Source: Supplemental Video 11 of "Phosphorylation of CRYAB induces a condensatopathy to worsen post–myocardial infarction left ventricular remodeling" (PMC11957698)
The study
The authors ask whether the heart chaperone protein CRYAB phase separates into condensates, whether phosphorylation at serine 59 affects this, and what that means for heart muscle after infarction. They also test the compound 25-hydroxycholesterol (25-HC).

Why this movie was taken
It is one of a pair (Videos 11 and 12) of live HEK293A cells expressing an optoDroplet construct, treated with diluent or 40 µM 25-HC. The file does not say which treatment this is; diluent is more likely from the order, but this is unsure. The construct joins CRYAB carrying the cardiomyopathy mutation R120G to mCherry and Cry2, a plant protein that clusters in blue light. Red is mCherry, so it shows where the fusion protein is. Cells were imaged by confocal microscopy 24 h after transfection, with a 488 nm laser to activate Cry2 and 561 nm to image mCherry. The paper compares 0 and 300 s of light; no clock is printed, and the frame interval is not given. Single panel. Scale bar 20 µm.

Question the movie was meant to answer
How is the red fusion protein distributed in the cell, and does this change during blue-light activation?

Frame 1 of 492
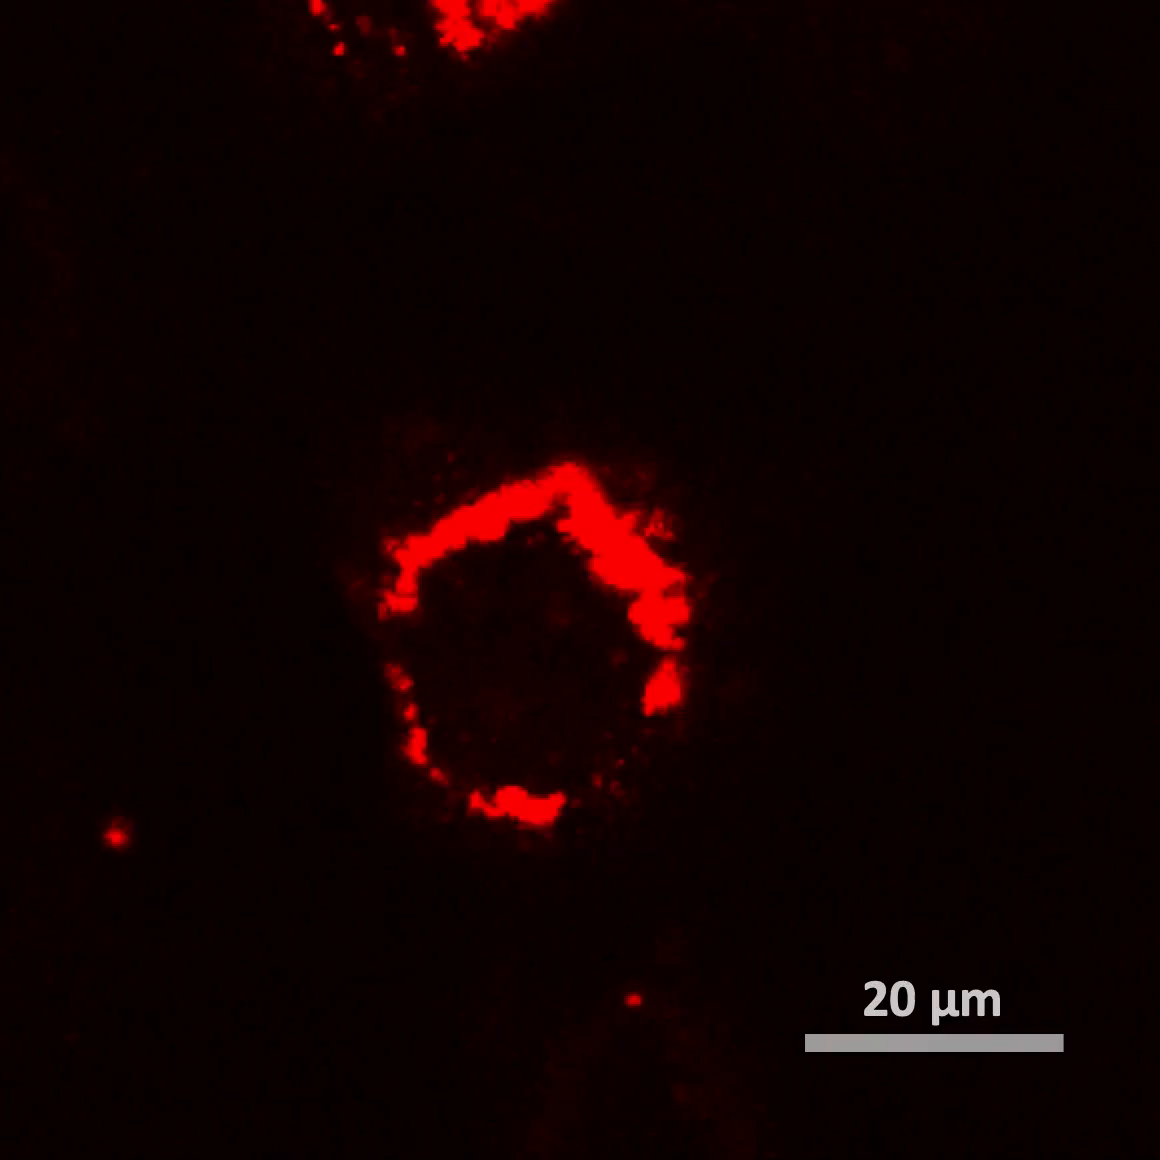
CRYAB is a small heat shock protein that normally assembles into dynamic oligomers and holds unfolding client proteins in a soluble state. The R120G mutation destabilises it: in other work on HEK293 cells, untagged R120G alone formed fine granules and perinuclear aggregates and was mostly insoluble, without any light (PMC3057972). Here HEK293A cells make R120G CRYAB fused to mCherry and Cry2. Blue light makes Cry2 self-associate, typically within seconds to minutes, raising the local valence of the fusion. The experiment asks whether that push drives soluble protein into condensates, or whether the mutant is already locked into assemblies that respond little.

In this cell the fusion is already heavily clustered at the start of the movie. It forms thick, irregular masses and smaller clumps in a broken ring around a region about 20 µm across that holds very little mCherry. That region is probably the nucleus, though no nuclear marker confirms this. On the thin side of the ring, dim diffuse fusion ends about 1 µm outside the small clumps, so those clumps lie at the cell's margin as well. The ragged, fused outlines look more like aggregates than round liquid droplets, but shape alone cannot show how mobile the protein is. The diffuse fusion is very dim beside the masses, so the soluble pool available to Cry2 may be small; the masses are saturated, so the true ratio cannot be read. A neighbouring cell also carries clumps.

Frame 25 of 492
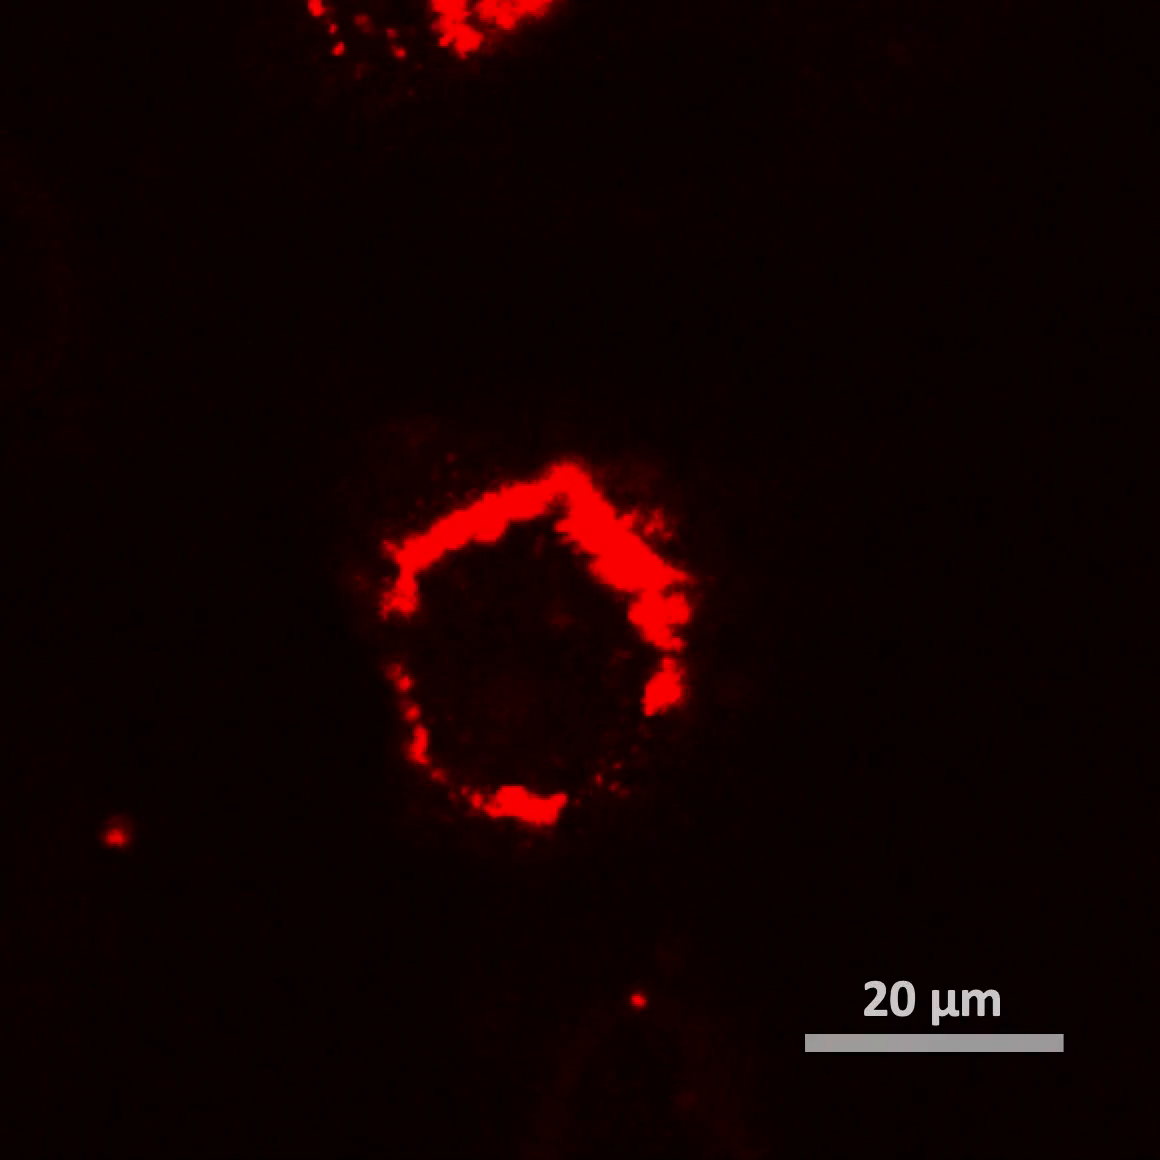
The R120G fusion keeps its arrangement through the first twentieth of the movie. The thick masses around the presumed nucleus hold their ragged outlines and the gaps between them, and the small clumps along the thinner side of the ring stay separate instead of merging or rounding up. No new mCherry puncta appear in the surrounding cytoplasm or inside the ring, and the neighbouring cell's clumps also look the same.

If Cry2 is already being activated, it has not drawn out a visible new set of condensates, which fits a fusion mostly held in pre-existing assemblies with little soluble protein left to recruit. The steady outlines suggest the masses are stiff or anchored, though protein could still exchange within them unseen, and saturation would hide any added protein. Because the frame interval is unknown, the light exposure may also simply still be too short.

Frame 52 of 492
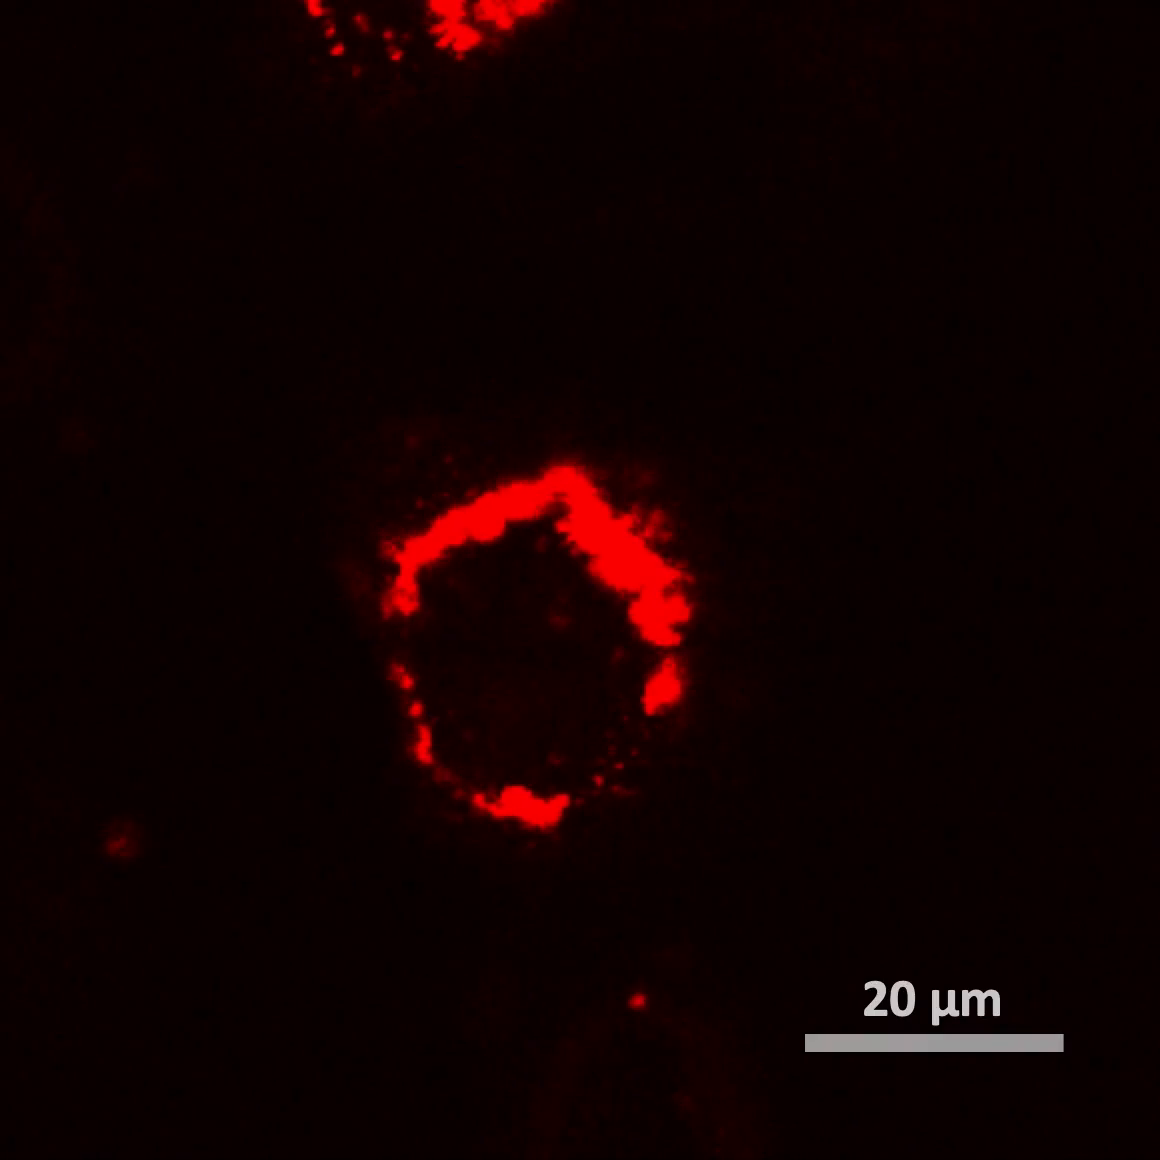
The R120G fusion stays locked in its ring of assemblies past the first tenth of the movie. The thick masses keep their jagged edges and corners, the small clumps along the thin side remain separate neighbours, and no lasting new mCherry puncta appear in the cytoplasm or the presumed nucleus. The clumps shift by well under a micrometre, and the faintest specks between them vary slightly. Small focus changes or slow cytoplasmic movement could cause both, so neither is evidence of Cry2-driven assembly.

The one clear change is outside this cell: an isolated mCherry-containing body dims and blurs early in the interval, then stays dim. It probably moved out of the focal plane, since bleaching or dissolution should not spare the similar small spot elsewhere so completely. The persistent outlines strengthen the case for stiff or anchored assemblies, although internal exchange would remain invisible.

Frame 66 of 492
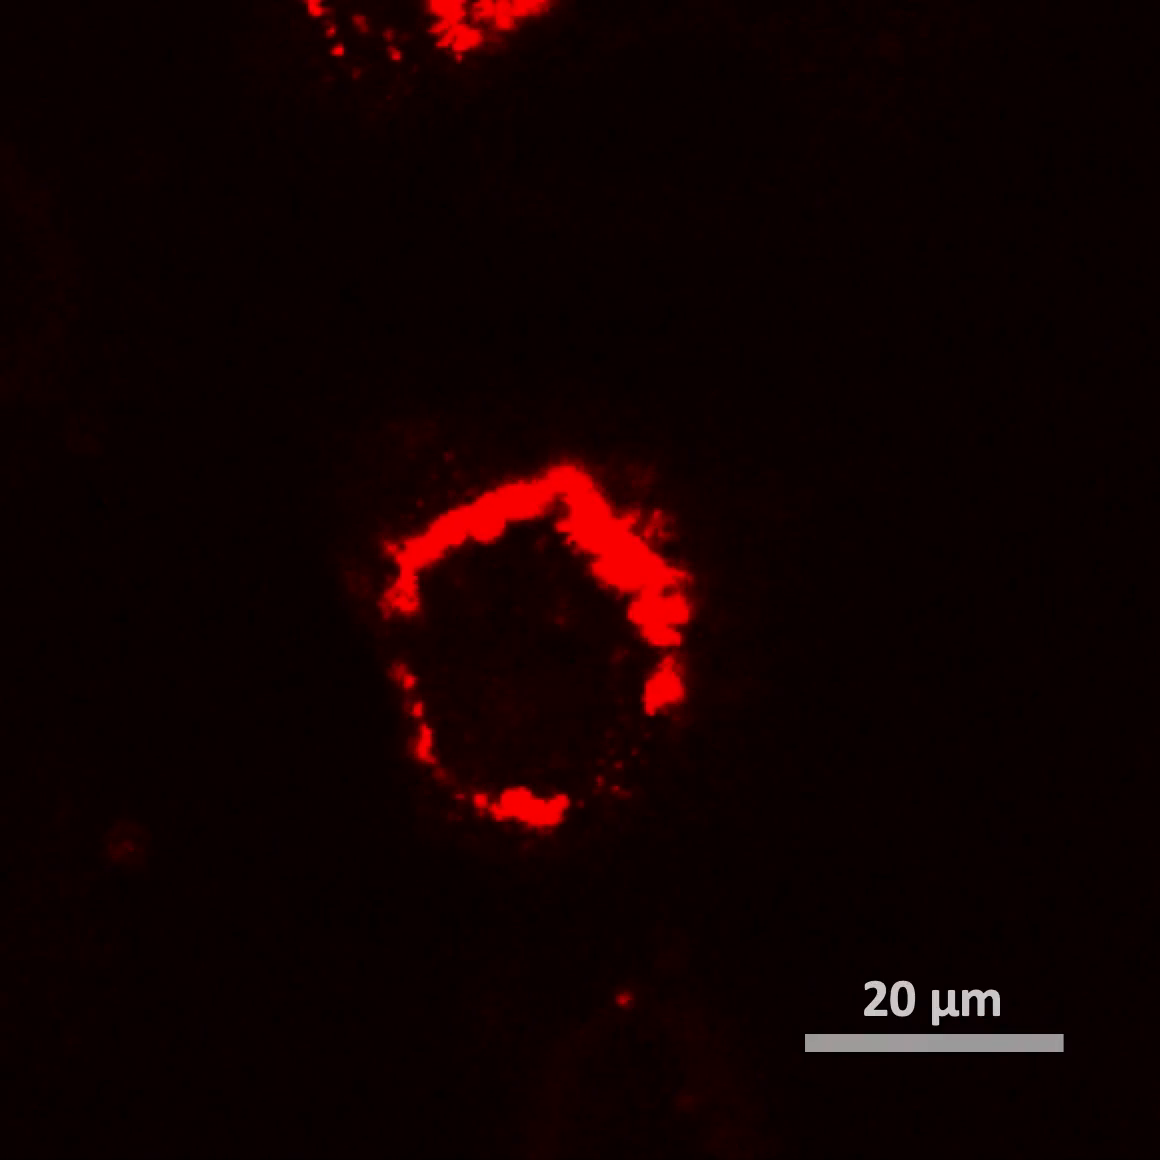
The R120G fusion still sits in the same perinuclear assemblies. The large masses keep their jagged outlines, and no new mCherry-containing bodies collect in the cytoplasm or the presumed nucleus. Only the small pieces rearrange: a clump at the end of the mass on the far side of the ring looks more distinct from its neighbour, and the fine specks beside that mass shift and fade slightly. Slight movement or a focus change explains this better than true fission or dissolution.

A separate mCherry spot, near a dimly outlined cell, jumps about 1 µm while the ring barely moves, so stage drift is not the cause. It is probably a small, loosely held aggregate or vesicle, or floating material. The isolated body seen earlier fades further, still consistent with leaving focus.

These changes come in one step between otherwise static stretches, so each acquired image is probably held over several movie frames; my earlier notes on persistence therefore rest on fewer independent observations than the frame count suggests.

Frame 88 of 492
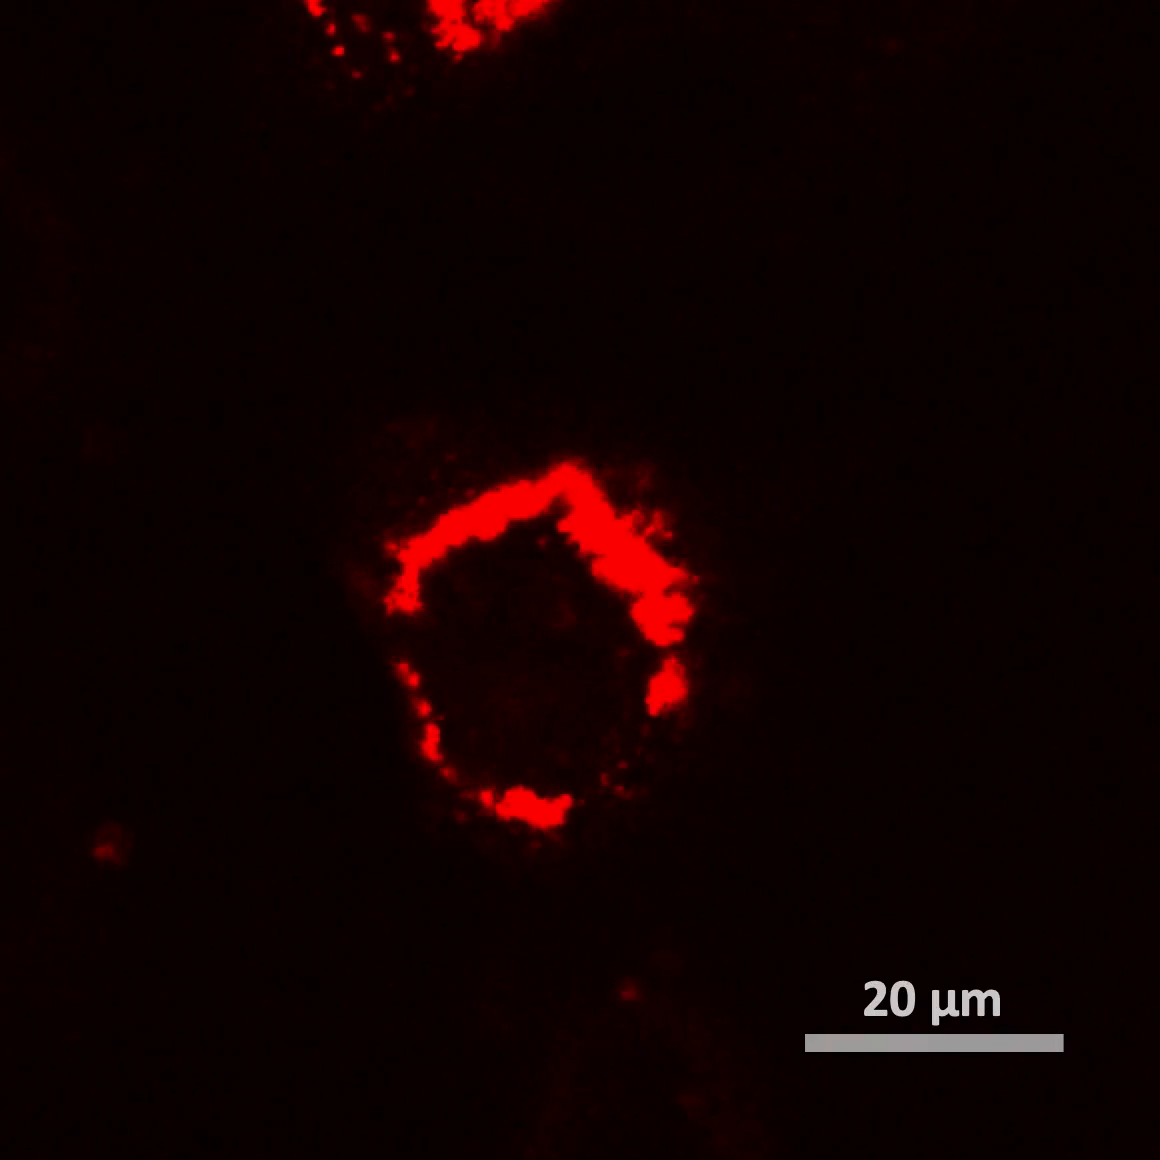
The R120G fusion keeps its perinuclear architecture, with no new mCherry condensates in the cytoplasm or the presumed nucleus. The thick masses retain their corners and gaps. The small clumps on the thin side shift roughly half a micrometre toward the ring's interior, slightly more than the large masses move, yet stay in the same order and do not coalesce. The neighbouring cell's clumps hardly move, so this is probably slight deformation of the cell or its cytoplasm carrying the assemblies along. Pieces that travel together without fusing or rounding fit solid-like or tethered aggregates, though few contacts are available to test fusion.

The isolated body that had faded regains signal early in the interval, now with a brighter spot inside a dim rounded outline, which supports the earlier focus explanation over bleaching or dissolution. The spot near the dimly outlined cell shifts and dims at the end, probably for the same reason. Neither change points to Cry2-driven assembly.

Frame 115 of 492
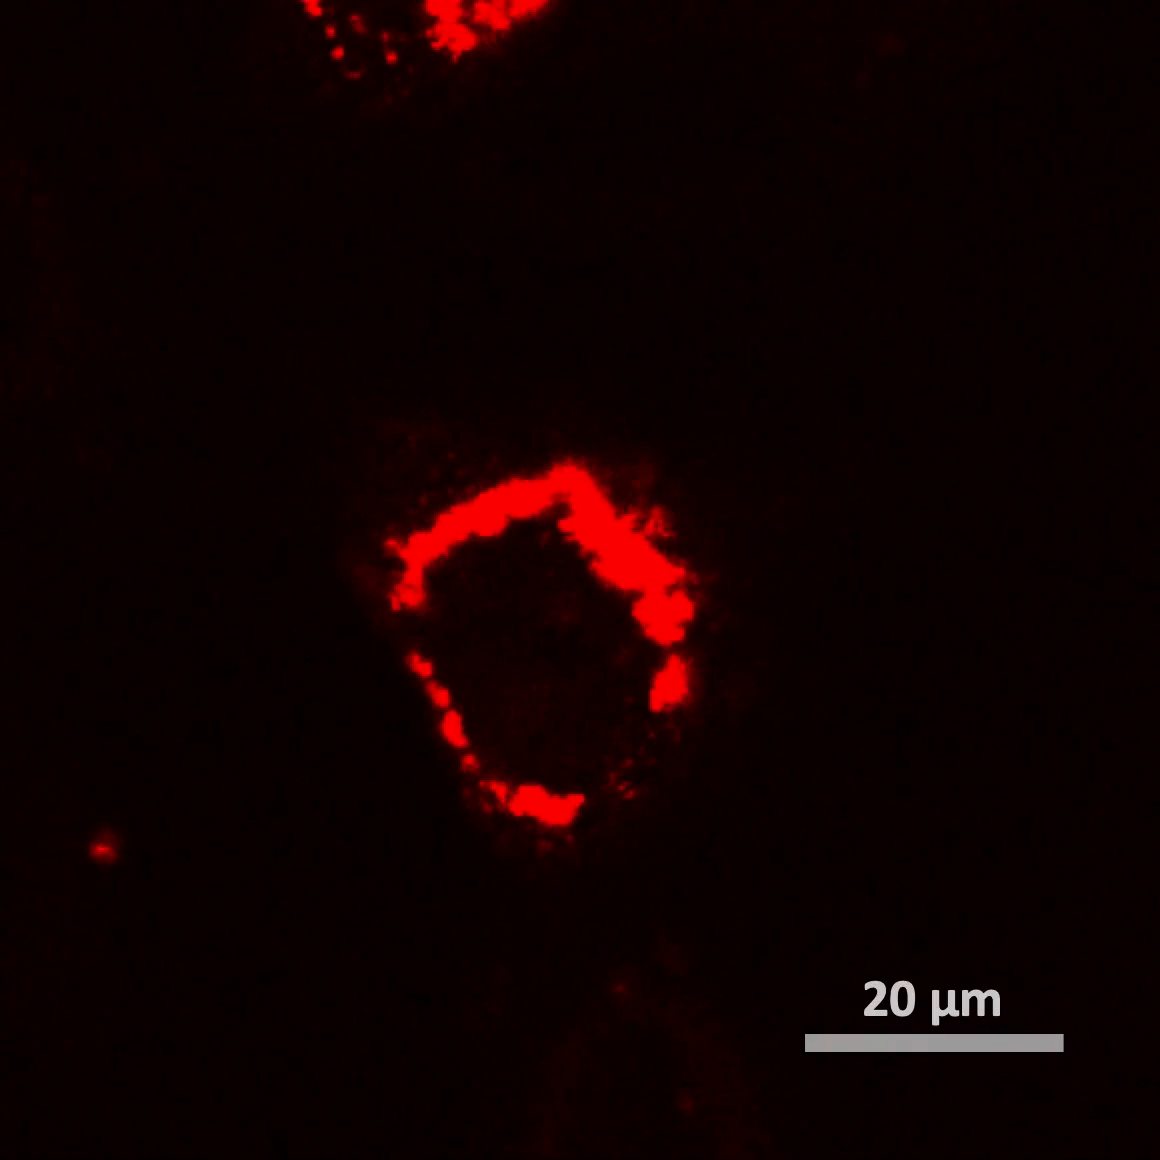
The cell pulls in its edge on the thin side of the ring and carries its R120G assemblies along. The dim diffuse fusion that marks the cell margin retreats by about 2 µm, leaving bare background behind it, and the row of small clumps stays just inside the moving edge. The clumps move 1–1.7 µm inward and also upward along the row, with the largest one moving farthest, so both the row and the edge straighten. The end mass shifts about 1 µm, while the thick masses opposite barely move. The movement starts abruptly early in the interval and then slows, and it cannot be stage drift. Loss of adhesion or contraction along that edge probably drives it, but nothing here reports either.

The small clumps also gain roughly a third in mCherry signal while the edge is moving, and some begin to saturate. Retraction could pack their material together or bring it into the focal plane. Cry2 recruitment is less likely, because the gain coincides with the retraction and similar fine specks beyond the end mass do not share it. The clumps keep their order without coalescing, and no new mCherry population appears. "Anchored" therefore has to mean relative to the cell edge, not fixed in place.

The isolated body sharpens again, consistent with returning focus.

